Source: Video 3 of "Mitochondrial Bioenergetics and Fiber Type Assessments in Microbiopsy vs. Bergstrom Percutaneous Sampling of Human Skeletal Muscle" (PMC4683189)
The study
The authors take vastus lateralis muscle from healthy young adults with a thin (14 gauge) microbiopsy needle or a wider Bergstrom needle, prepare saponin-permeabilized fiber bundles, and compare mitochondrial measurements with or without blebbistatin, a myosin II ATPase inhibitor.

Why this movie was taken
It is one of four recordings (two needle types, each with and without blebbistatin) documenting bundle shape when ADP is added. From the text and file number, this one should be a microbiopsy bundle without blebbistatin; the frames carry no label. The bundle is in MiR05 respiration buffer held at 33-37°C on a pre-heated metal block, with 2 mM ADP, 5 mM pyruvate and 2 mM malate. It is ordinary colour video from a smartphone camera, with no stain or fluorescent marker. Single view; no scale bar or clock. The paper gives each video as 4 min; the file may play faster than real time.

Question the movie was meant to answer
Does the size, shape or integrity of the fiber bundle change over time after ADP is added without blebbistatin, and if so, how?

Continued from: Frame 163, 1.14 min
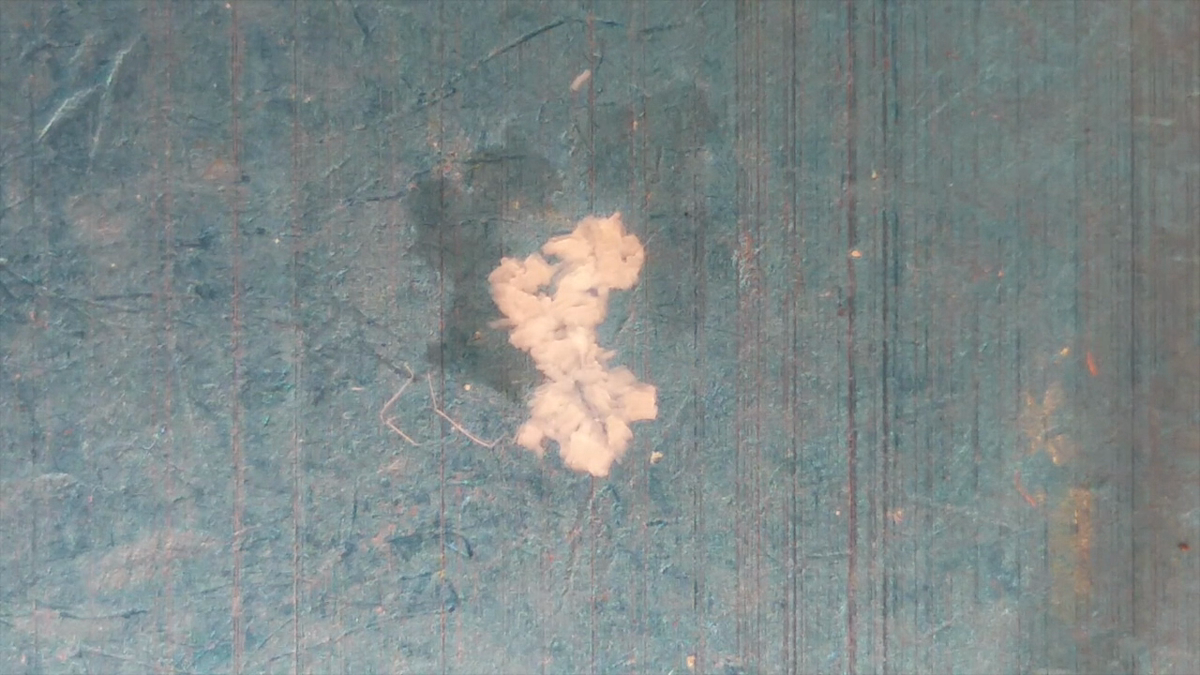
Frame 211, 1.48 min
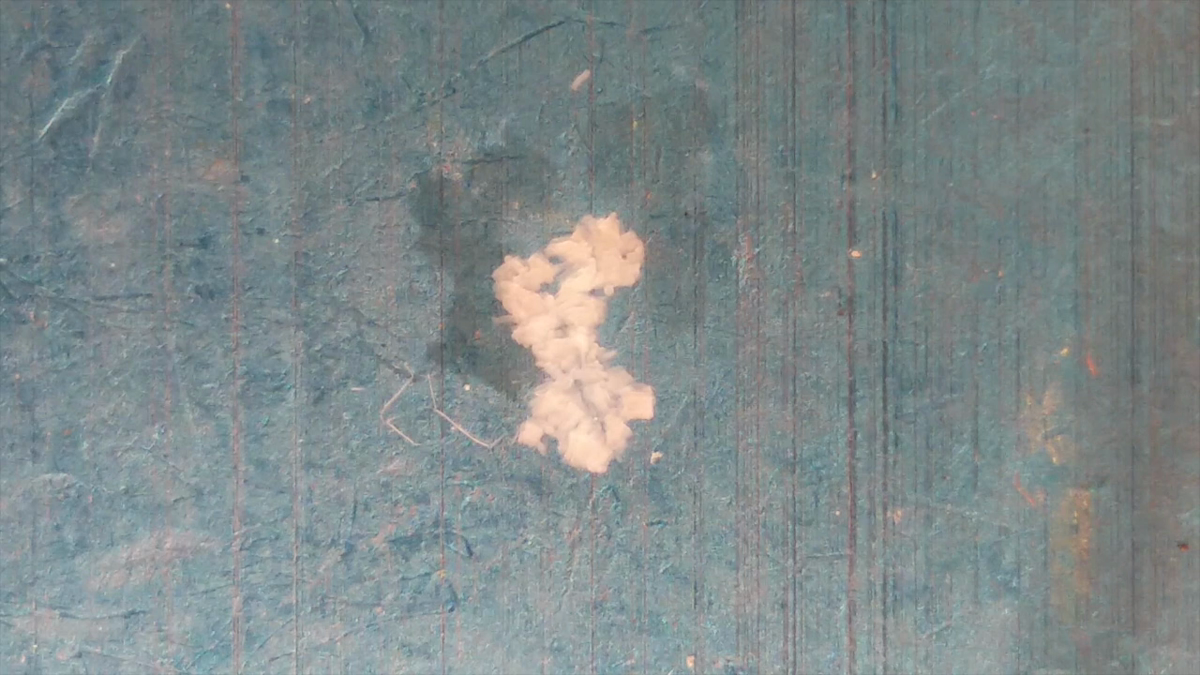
The permeabilized bundle keeps drawing in slowly, losing roughly another 2% of its length over about 20 seconds of playback. The far end of the lower lobe and its side projection retract, and the outer edge of the upper lobe also moves inward, while the bundle's top stays nearly fixed. Edges on opposite sides converge as nearby loose pieces hold position, so this is compaction rather than drift.

Continuation long after the flow died strengthens slow myosin-driven shortening over settling, though passive recoil is not excluded. The pace is similar to before, with no sudden onset, which suits weak, partial activation better than a calcium-triggered contraction. A single shortening fiber should thicken, yet the bundle narrows as well. Probably its teased fibers point in many directions and each pulls its own tip inward, with any thickening toward the camera unseen. No fibers detach, so the bundle remains intact.

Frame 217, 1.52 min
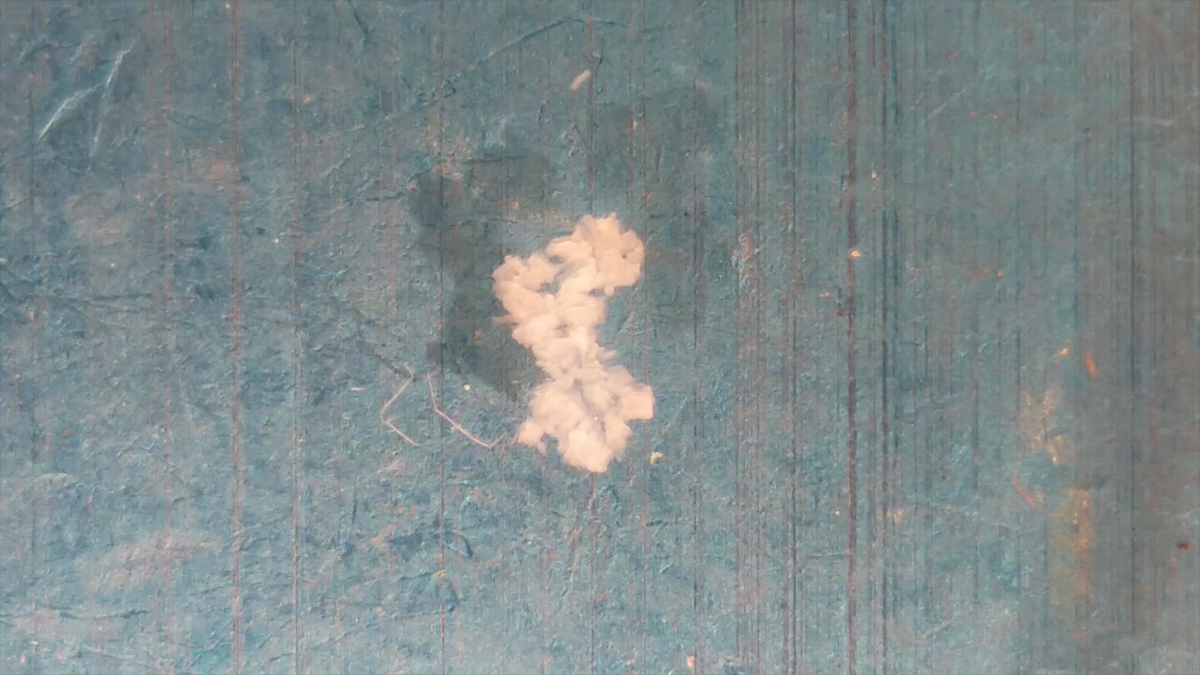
The permeabilized bundle shows no measurable shape change over these two seconds or so: its two lobes, waist, gaps and fiber tips hold their outline, and no pieces come loose. This does not mean the slow drawing-in has stopped. At the recent pace of about 2% in 20 seconds, the bundle would lose only around a quarter of a percent of its length here, which is within the flicker. The stillness excludes only a sudden acceleration or a recoil large enough to see.

That pace is itself informative. Fully activated, lightly loaded human fibers near body temperature can shorten by a large fraction of their length within a second, so this creep is far slower. If myosin drives it, probably few cross-bridges are cycling, or many are held back by ADP-slowed detachment, rigor links and tangled neighbouring fibers. Passive recoil remains possible.

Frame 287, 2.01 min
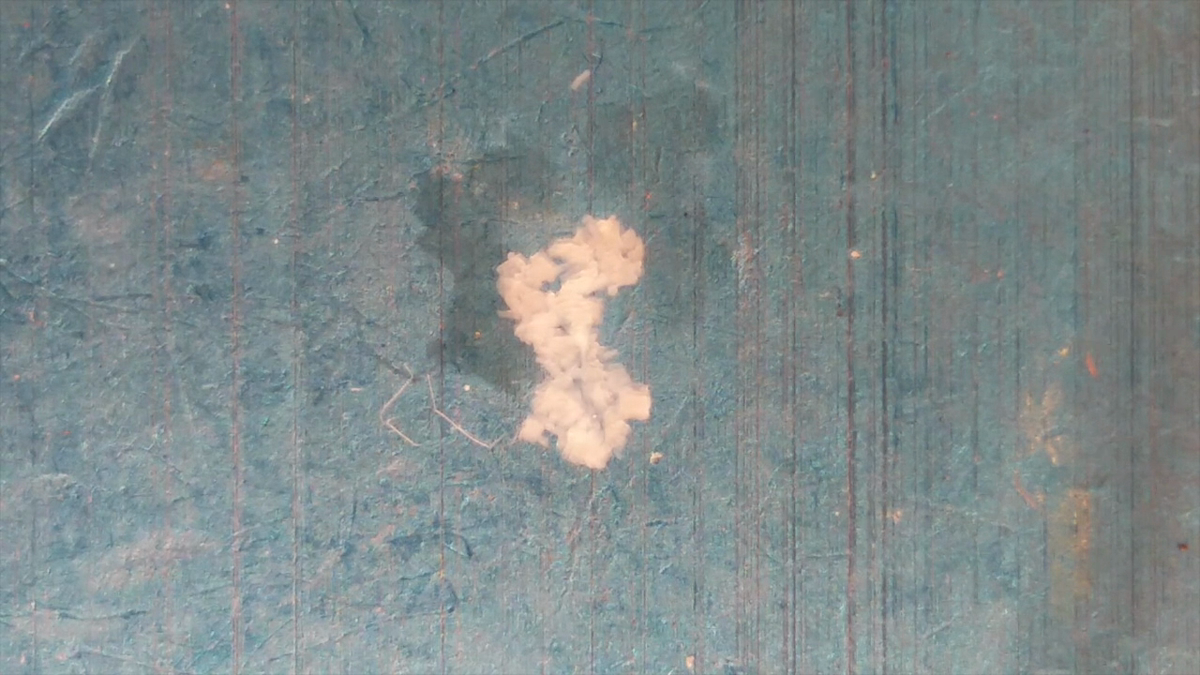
The permeabilized bundle keeps drawing in, losing roughly another 2.5% of its length over about 30 seconds, so the stillness in the last note was a short sampling window rather than an end to the creep. Both side margins retract along with the far end of the lower lobe, while the nearby loose piece and fine strand stay put. The gap in the upper lobe widens further as its two sides pull in different directions. The change builds gradually, with no jerk or rebound.

Shortening from the longest, pre-contraction shape now totals about 6%. The lengthwise pace is the same as before, although narrowing has slowed, and such persistence favours slow myosin cycling over simple elastic recoil, although viscoelastic creep can also last this long. If myosin is cycling, each ATP it splits returns ADP to the mitochondria, so contraction and respiration would be coupled. In other permeabilized-fiber work, contraction alters the apparent ADP sensitivity of respiration, which is a reason to use blebbistatin. No fibers detach, so the bundle remains intact.

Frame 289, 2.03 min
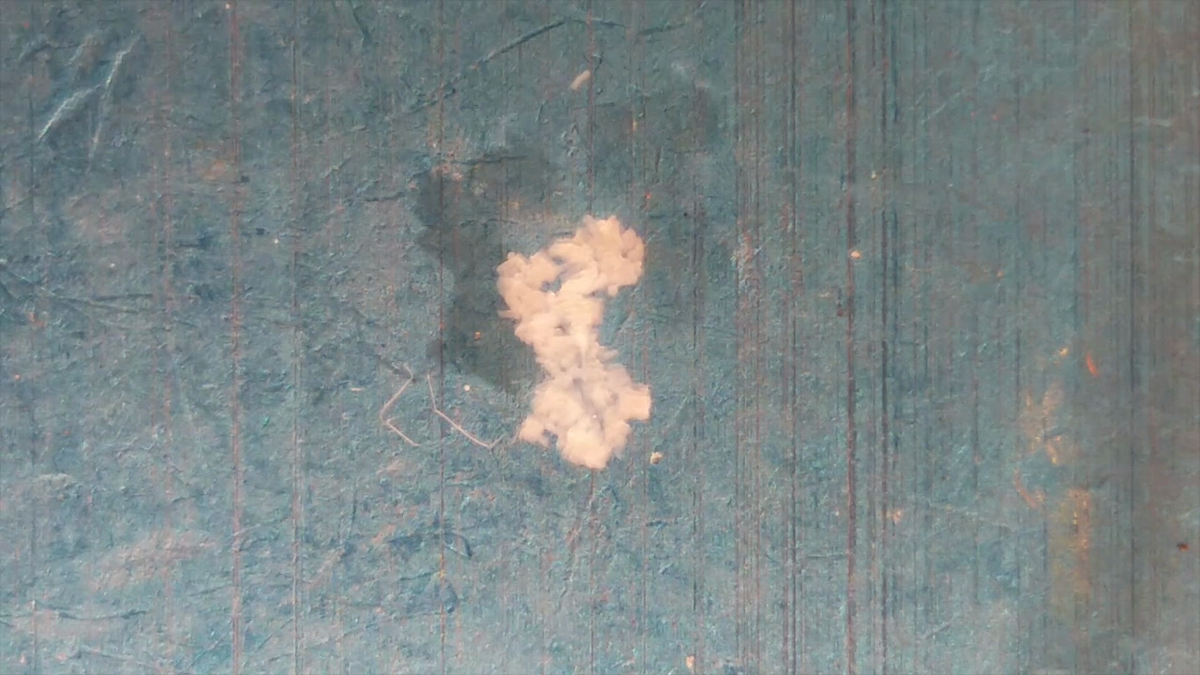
The permeabilized bundle shows no detectable shape change over this second or so: both lobes, the waist, the gaps and the fiber tips keep their positions, and nothing detaches. At the recent creep rate it would lose only about a tenth of a percent of its length, so slow shortening may well be continuing unseen. The interval rules out only an abrupt contraction, recoil or break.

A supply limit not yet considered is oxygen. This bath is not visibly stirred, so near body temperature, respiring mitochondria in the thicker lobes could draw oxygen down faster than diffusion replaces it. If so, ATP for myosin would come mainly from well-supplied outer fibers, with adenylate kinase contributing elsewhere, while core fibers might stay closer to rigor. Such uneven fuelling could help explain a slow, partial contraction, but this is a guess that outline alone cannot test.

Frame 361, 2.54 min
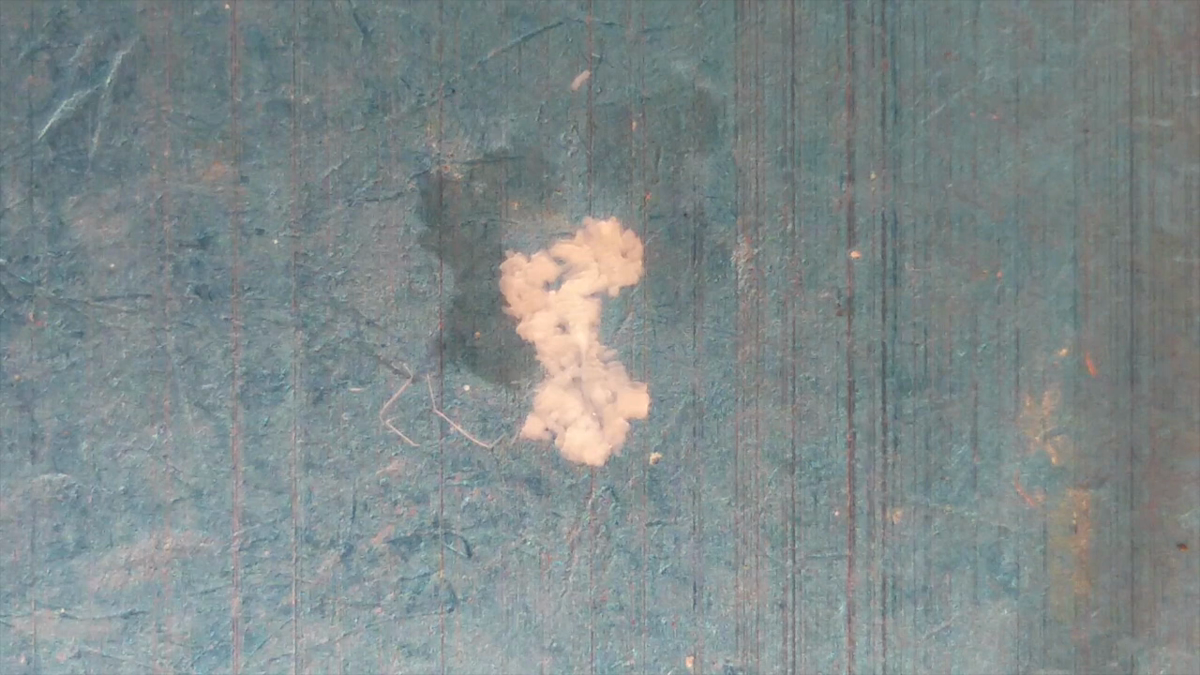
The permeabilized bundle is still drawing in, but more slowly, losing roughly 1.7% of its length over about 30 seconds against about 2.5% in the previous stretch. The far end of the lower lobe and both side margins retract slightly inward while the top barely moves, and the neighbouring loose piece and strand hold position, so the tissue itself is compacting. The gap in the upper lobe still widens a little. Total shortening from the longest shape is now nearly 8%.

Shortening fibers may be meeting more resistance as they press on one another, or cross-bridge turnover may be falling as ATP supply, ADP and phosphate shift. Passive viscoelastic creep also decelerates, so this weakens the earlier argument that persistence favours myosin. No fibers detach or break, so the bundle keeps its integrity while becoming smaller in outline.

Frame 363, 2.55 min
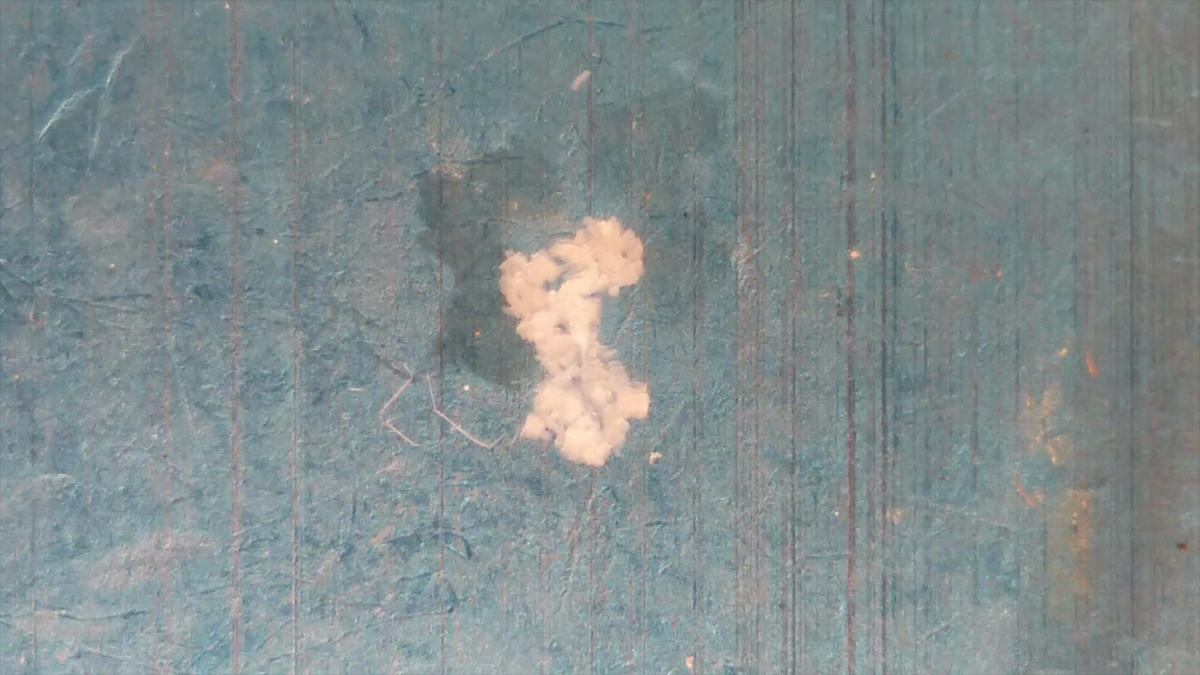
The permeabilized bundle does not visibly change over this interval of less than a second: both lobes, the waist, the gaps and the projecting fiber tips keep their outline, and no fibers detach. At the latest creep rate it would lose well under a tenth of a percent of its length, so this stillness cannot show whether the slow drawing-in has continued, slowed further or stopped. It excludes only an abrupt twitch, recoil or break.

The cause of the nearly 8% shortening so far also stays open. Slow myosin cycling and passive creep of teased fibers would look the same on this timescale. The more telling test is a matching bundle with blebbistatin, which holds myosin in a weakly bound state. In the companion recording that probably shows one, length falls only about 2% over the whole movie, which favours myosin for most of the shortening here, although its projected area still shrinks by about a tenth, so some compaction does not need active myosin or was not fully inhibited.

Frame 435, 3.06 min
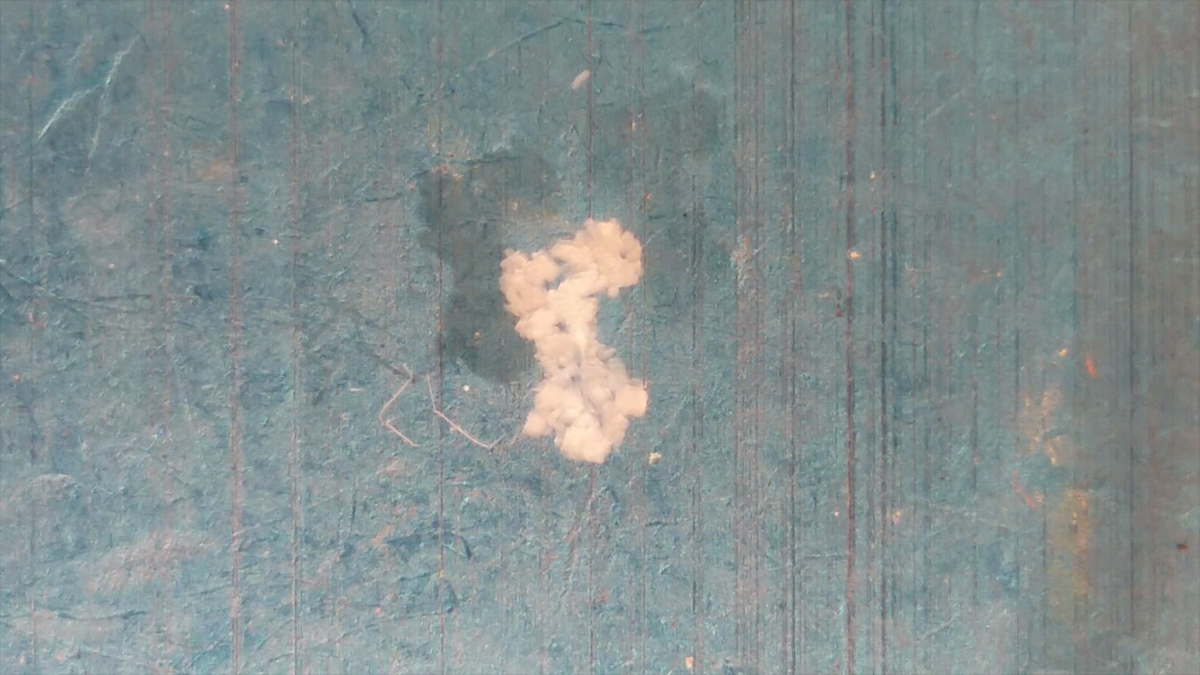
The permeabilized bundle is still drawing in, losing roughly another 1.8% of its length over about 30 seconds. The far end of the lower lobe and its two side corners pull slightly inward, and the top now retracts a little too, while the neighbouring strand and loose pieces stay put. The change is gradual, so the creep has not stopped; its pace resembles the last long stretch and confirms the slowing seen there.

Total shortening from the longest shape is now about 9%. If fibers lay along the bundle and shortened evenly, sarcomeres near 2.5 µm would each lose a little over 0.2 µm, well within normal filament sliding and far from destructive hypercontracture. That is only a guide, because the fibers point in many directions and passive creep remains possible. The gap in the upper lobe stays open and no fibers detach, so the bundle becomes smaller without visibly losing integrity, and its diffusion paths probably change little.

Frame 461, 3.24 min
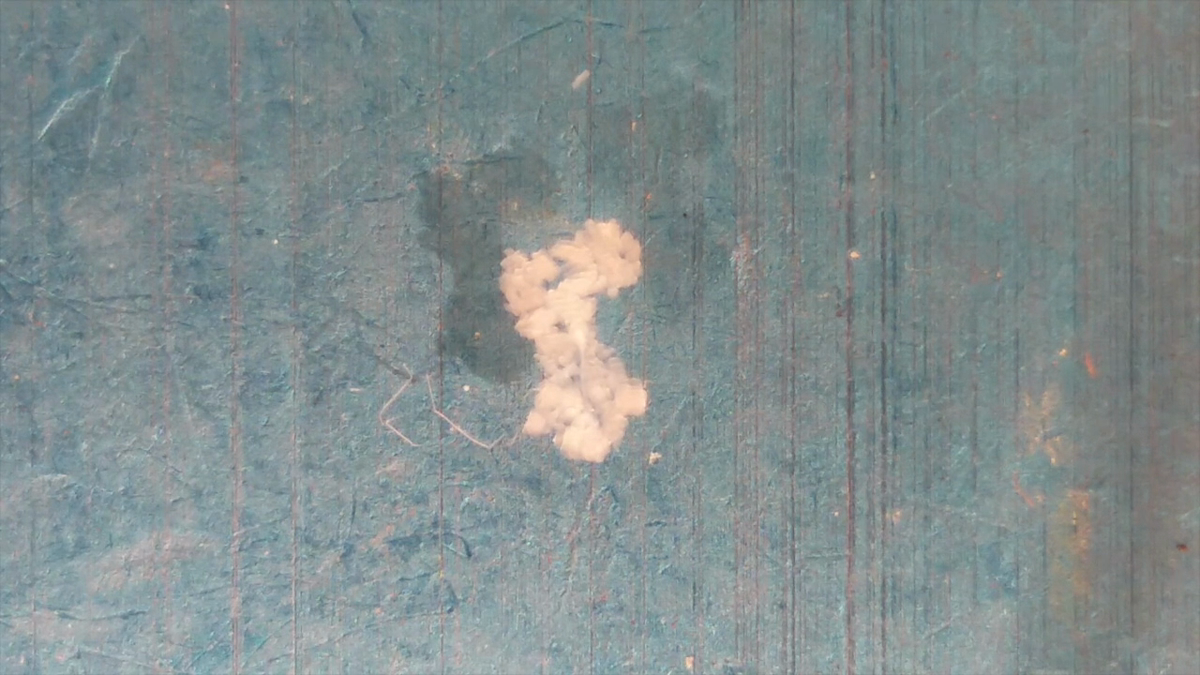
The permeabilized bundle is creeping inward by only about half a percent of its length over these 11 seconds or so. The far end of the lower lobe edges toward the waist, which itself barely moves, so nearly all the shortening here lies in the lower lobe. That is what the recent slow pace predicts, and total shortening from the longest shape is now close to 10%. The waist and upper gap persist, no fibers detach, and nothing suggests a late contracture or re-lengthening.

Temperature offers another possible reason for the slower pace than in the first minutes. Myosin cycling is strongly temperature-dependent, and in other permeabilized-fiber work blebbistatin is added at 37°C specifically to prevent spontaneous contraction (PMC12031883). If the pre-heated block cooled within its reported 33-37°C range, cross-bridge turnover would fall, but the video gives no temperature reading to test this.

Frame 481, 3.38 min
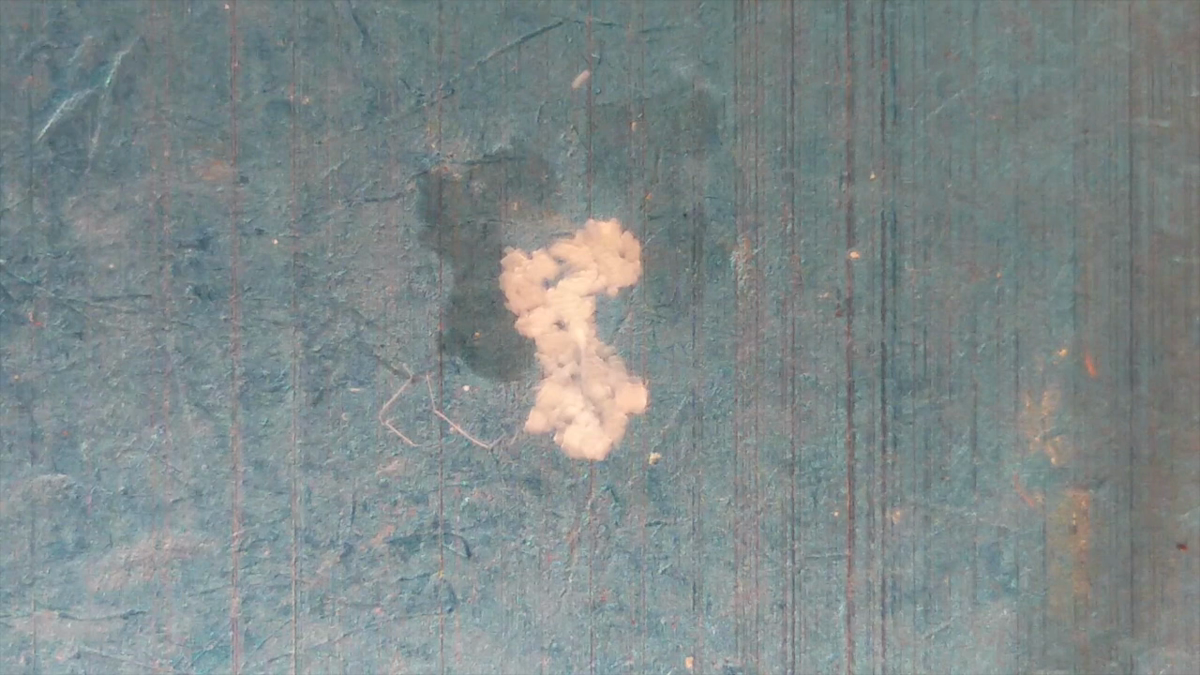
The permeabilized bundle is still creeping inward, by about 0.6% of its length over these eight seconds or so, and the movement has a new form. The waist and much of the upper lobe, which had been nearly stationary, now shift together with the lower lobe toward the top, while the outline of the top itself stays almost fixed. The neighbouring strand and loose pieces stay put and no fibers detach. Total shortening from the longest shape is a little over 10%, with neither a late contracture nor a recoil.

The far end has repeatedly moved more than the top, but this does not show that its fibers are the most active. If the upper lobe grips the surface more firmly, shortening anywhere along the bundle would add up as movement of the freer lower end. The waist beginning to move after standing still fits such a picture: part of the bundle may have slipped on the surface as tension built within it. Uneven friction is thus a plausible alternative to regional differences in cross-bridge activity or ATP supply, and it applies equally to passive creep.

